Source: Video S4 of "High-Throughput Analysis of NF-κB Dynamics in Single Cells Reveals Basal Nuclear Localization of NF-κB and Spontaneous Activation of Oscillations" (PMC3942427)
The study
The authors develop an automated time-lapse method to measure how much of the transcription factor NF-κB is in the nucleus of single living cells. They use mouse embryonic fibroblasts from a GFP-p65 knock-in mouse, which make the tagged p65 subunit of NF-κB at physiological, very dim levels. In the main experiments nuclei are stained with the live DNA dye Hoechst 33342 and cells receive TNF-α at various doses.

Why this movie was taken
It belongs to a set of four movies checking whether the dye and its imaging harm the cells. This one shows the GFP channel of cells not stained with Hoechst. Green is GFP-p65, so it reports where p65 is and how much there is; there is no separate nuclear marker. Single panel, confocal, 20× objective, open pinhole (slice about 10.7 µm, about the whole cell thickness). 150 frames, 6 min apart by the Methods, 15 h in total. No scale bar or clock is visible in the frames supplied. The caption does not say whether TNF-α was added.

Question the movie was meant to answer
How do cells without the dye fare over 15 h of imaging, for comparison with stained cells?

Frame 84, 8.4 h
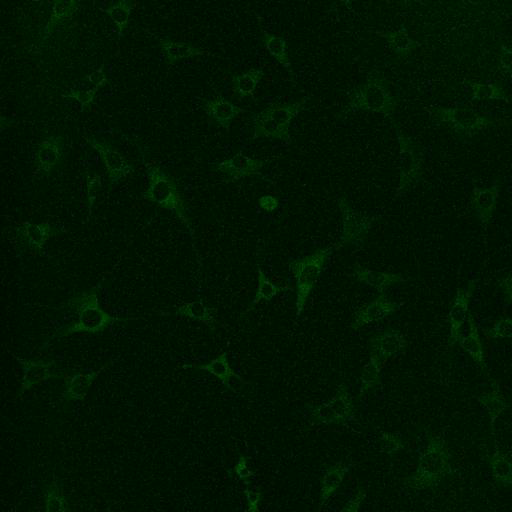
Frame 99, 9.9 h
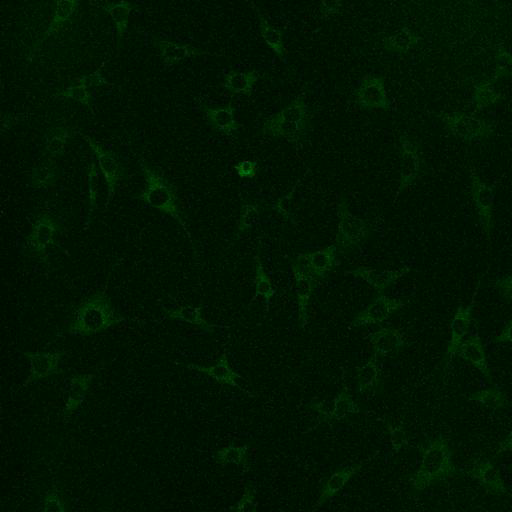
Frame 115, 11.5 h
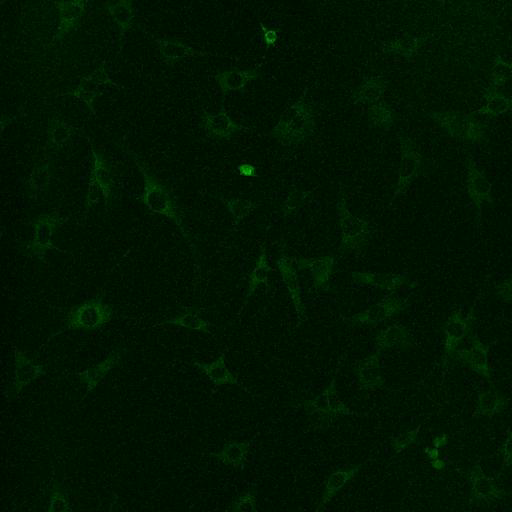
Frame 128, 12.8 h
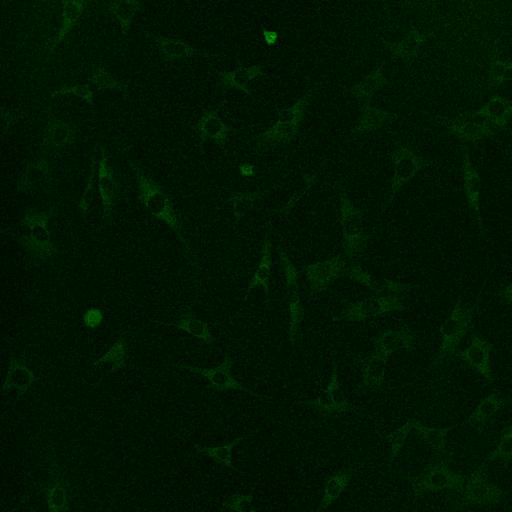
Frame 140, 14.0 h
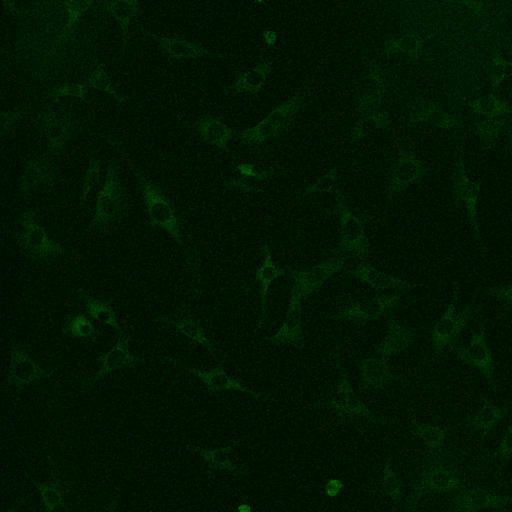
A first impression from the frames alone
Dying cells follow a similar two-step timetable: nuclear exclusion lost about 0.8-1 h after contraction, abrupt p65 loss about 2.2-2.4 h after contraction. Frames: the central cell contracts at 9.7-9.9 h, loses its dark nucleus by about 10.7 h and drops in signal near 12.1 h. The top cell contracts at about 11.0 h, loses its dark centre by about 11.8 h and drops at 13.3-13.4 h. The intervals nearly match although the start times differ by over an hour. The lower-edge cell (compact from about 13.2 h, drop at 14.8-14.9 h) is shorter and partly out of view. Established: late loss of membrane integrity after apoptosis releases soluble protein. Inference: GFP-p65 alone may report two death steps, nuclear barrier or transport failure and then plasma-membrane failure. With two complete cases the match could be chance.

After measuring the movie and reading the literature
Dying cells leak p65 about two hours after shrinking
In 3 of 3 dying mouse fibroblasts examined, the cell shrinks suddenly, its dark nucleus fills in with p65 signal within about an hour, and 1.7–2.4 hours after shrinking most of that signal vanishes abruptly, as expected when a dead cell becomes leaky.

The decisive tests cannot be run: these three cells have no nuclear marker, caspase reporter or membrane-impermeant dye. What can be checked is the sequence, and it is there in 3 of 3 dying cells examined.

Two fibroblasts contract abruptly at frames 99 and 110, and a third, cut by the lower edge, at 132. The nucleus first stays a dark hole, then fills: around frame 107 in the central cell, by 119 in the top cell, at 136 in the edge cell. At frames 122, 134 and 149 the GFP falls within one frame to about 35–42%, leaving a dim corpse in place.

The fall is not an imaging fault. Neighbours keep a median of 92–96% of their signal. In the stained movie one event, a touching pair that rounds up around frames 112–115, loses GFP at 134–136 while its Hoechst signal, although saturated, stays. That is about 2.1–2.3 h after contraction, with identity across 111–114 inferred.

The timetable is weaker than the sequence. Contraction to drop takes 2.3, 2.4 and 1.7 h; contraction to filling 0.8, 0.9 and 0.4 h. Two cells match and the third does not. Filling to drop (1.5, 1.5, 1.3 h) is closer, but was compared after the fact in three cells.

Several measurements limit the reading. Before contraction the core-to-rim measure is noisy, overlapping the central cell's 'filled' values. Integrated GFP rises strongly at contraction, so it is not a protein amount, and against the spread cell the final loss is only about 25–30%. In the stained pair, Hoechst itself disappears from the fixed mask after frame 142. Nuclear filling could not be resolved there.

The drop is best explained, by inference, as membrane failure late in apoptosis-like death. The first step is undecided: leaky nuclear pores are known in apoptosis (review), but a 10.7 µm slice may simply hide a small nucleus in a rounded cell.

The source paper uses these movies for a death rate near 5% and discards apoptotic cells; Figure 1 and Table S1 add nothing on death timing, and the other figures were judged by caption only. The nearest paper opened already reports macromolecule loss at secondary necrosis. What remains new is the timing of GFP-p65 in three cells. Its use is a caution: rising nuclear p65 in a shrinking cell can mean dying, not NF-κB activation (inference).

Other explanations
1. Optical filling (about 45%): a rounded cell puts cytoplasm above and below a small nucleus inside the 10.7 µm slice, hiding the hole. For: the thick slice; filling accompanies shrinkage in C (309→250 px, frames 104–108); T fills partly gradually. Against: the hole is still clear just after contraction, and T's final step comes with little area change (248→256 px, 118→119). Test needed: nuclear marker with thin z-sections; cannot be run.
2. Shared timetable (about 10%). For: C 2.3 h, T 2.4 h, Video S2 pair about 2.1–2.3 h (identity over 111–114 inferred). Against: L 1.7 h; 3 cells plus one non-independent pair; deaths not finished by frame 150 are lost. Test needed: many dying cells; too few here.
3. Focus, detachment, bleaching or encoding artefact (<3%): against; Hoechst in a check.
4. p65 degradation or GFP quenching (about 10%): p65 is a caspase target (abstract only), but a large fall in 6 min with a stable remnant fits leakage better. Test needed: impermeant dye; absent.
5. Mitosis (<2%): against, the bodies never split or respread.
(Rivals 1 and 2 concern separate steps, so the figures do not sum to one.)

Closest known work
Nearest opened: PMC8720079 (passages). Same: apoptotic cells progress to secondary necrosis, and significant loss of dextrans is seen only once cells stain with SYTOX Blue. Differs: Fas-triggered L929 cells, dextrans, flow cytometry every 2 h.
PMC7184752 (opened, passages): review; caspases raise nuclear envelope permeability and allow passive diffusion into the nucleus. Same: the proposed first step. Differs: not p65, no paired timing.
Abstracts only: PMC10657445, PMC10307625, PMC10307626, NINJ1 in membrane permeabilization or rupture; PMC2631510, caspase-3 cleavage of p65.
Left as new: only the 6-min timing of endogenous-level GFP-p65 in three dying fibroblasts. Searches were limited to titles and abstracts of open papers.

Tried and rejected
Two automatic drop searches without a shape rule were swamped by moving and dividing cells (output truncated). A stricter search found the three known drops and the Video S2 pair, plus transient bright cells, many recognisable as divisions in overview frames; not every hit was inspected, so this is not a census of deaths. A Video S2 drop near (213, 442), frame 69, was not counted: irregular body, barely visible Hoechst, no clean contraction, moving onto a neighbour; if it was a death it does not follow the timetable. Inner/outer ratio was unreliable for dim spread cells; the darkest-core replacement is also noisy before contraction. An apparently persistent dark centre in the upper Video S2 body was against the first step, but averaging with Hoechst overlay resolved no GFP minimum: no conclusion. No halo of released GFP was established, only a slight rise 12–16 px out at frame 122. Dye uptake could not be tested, Hoechst being saturated.

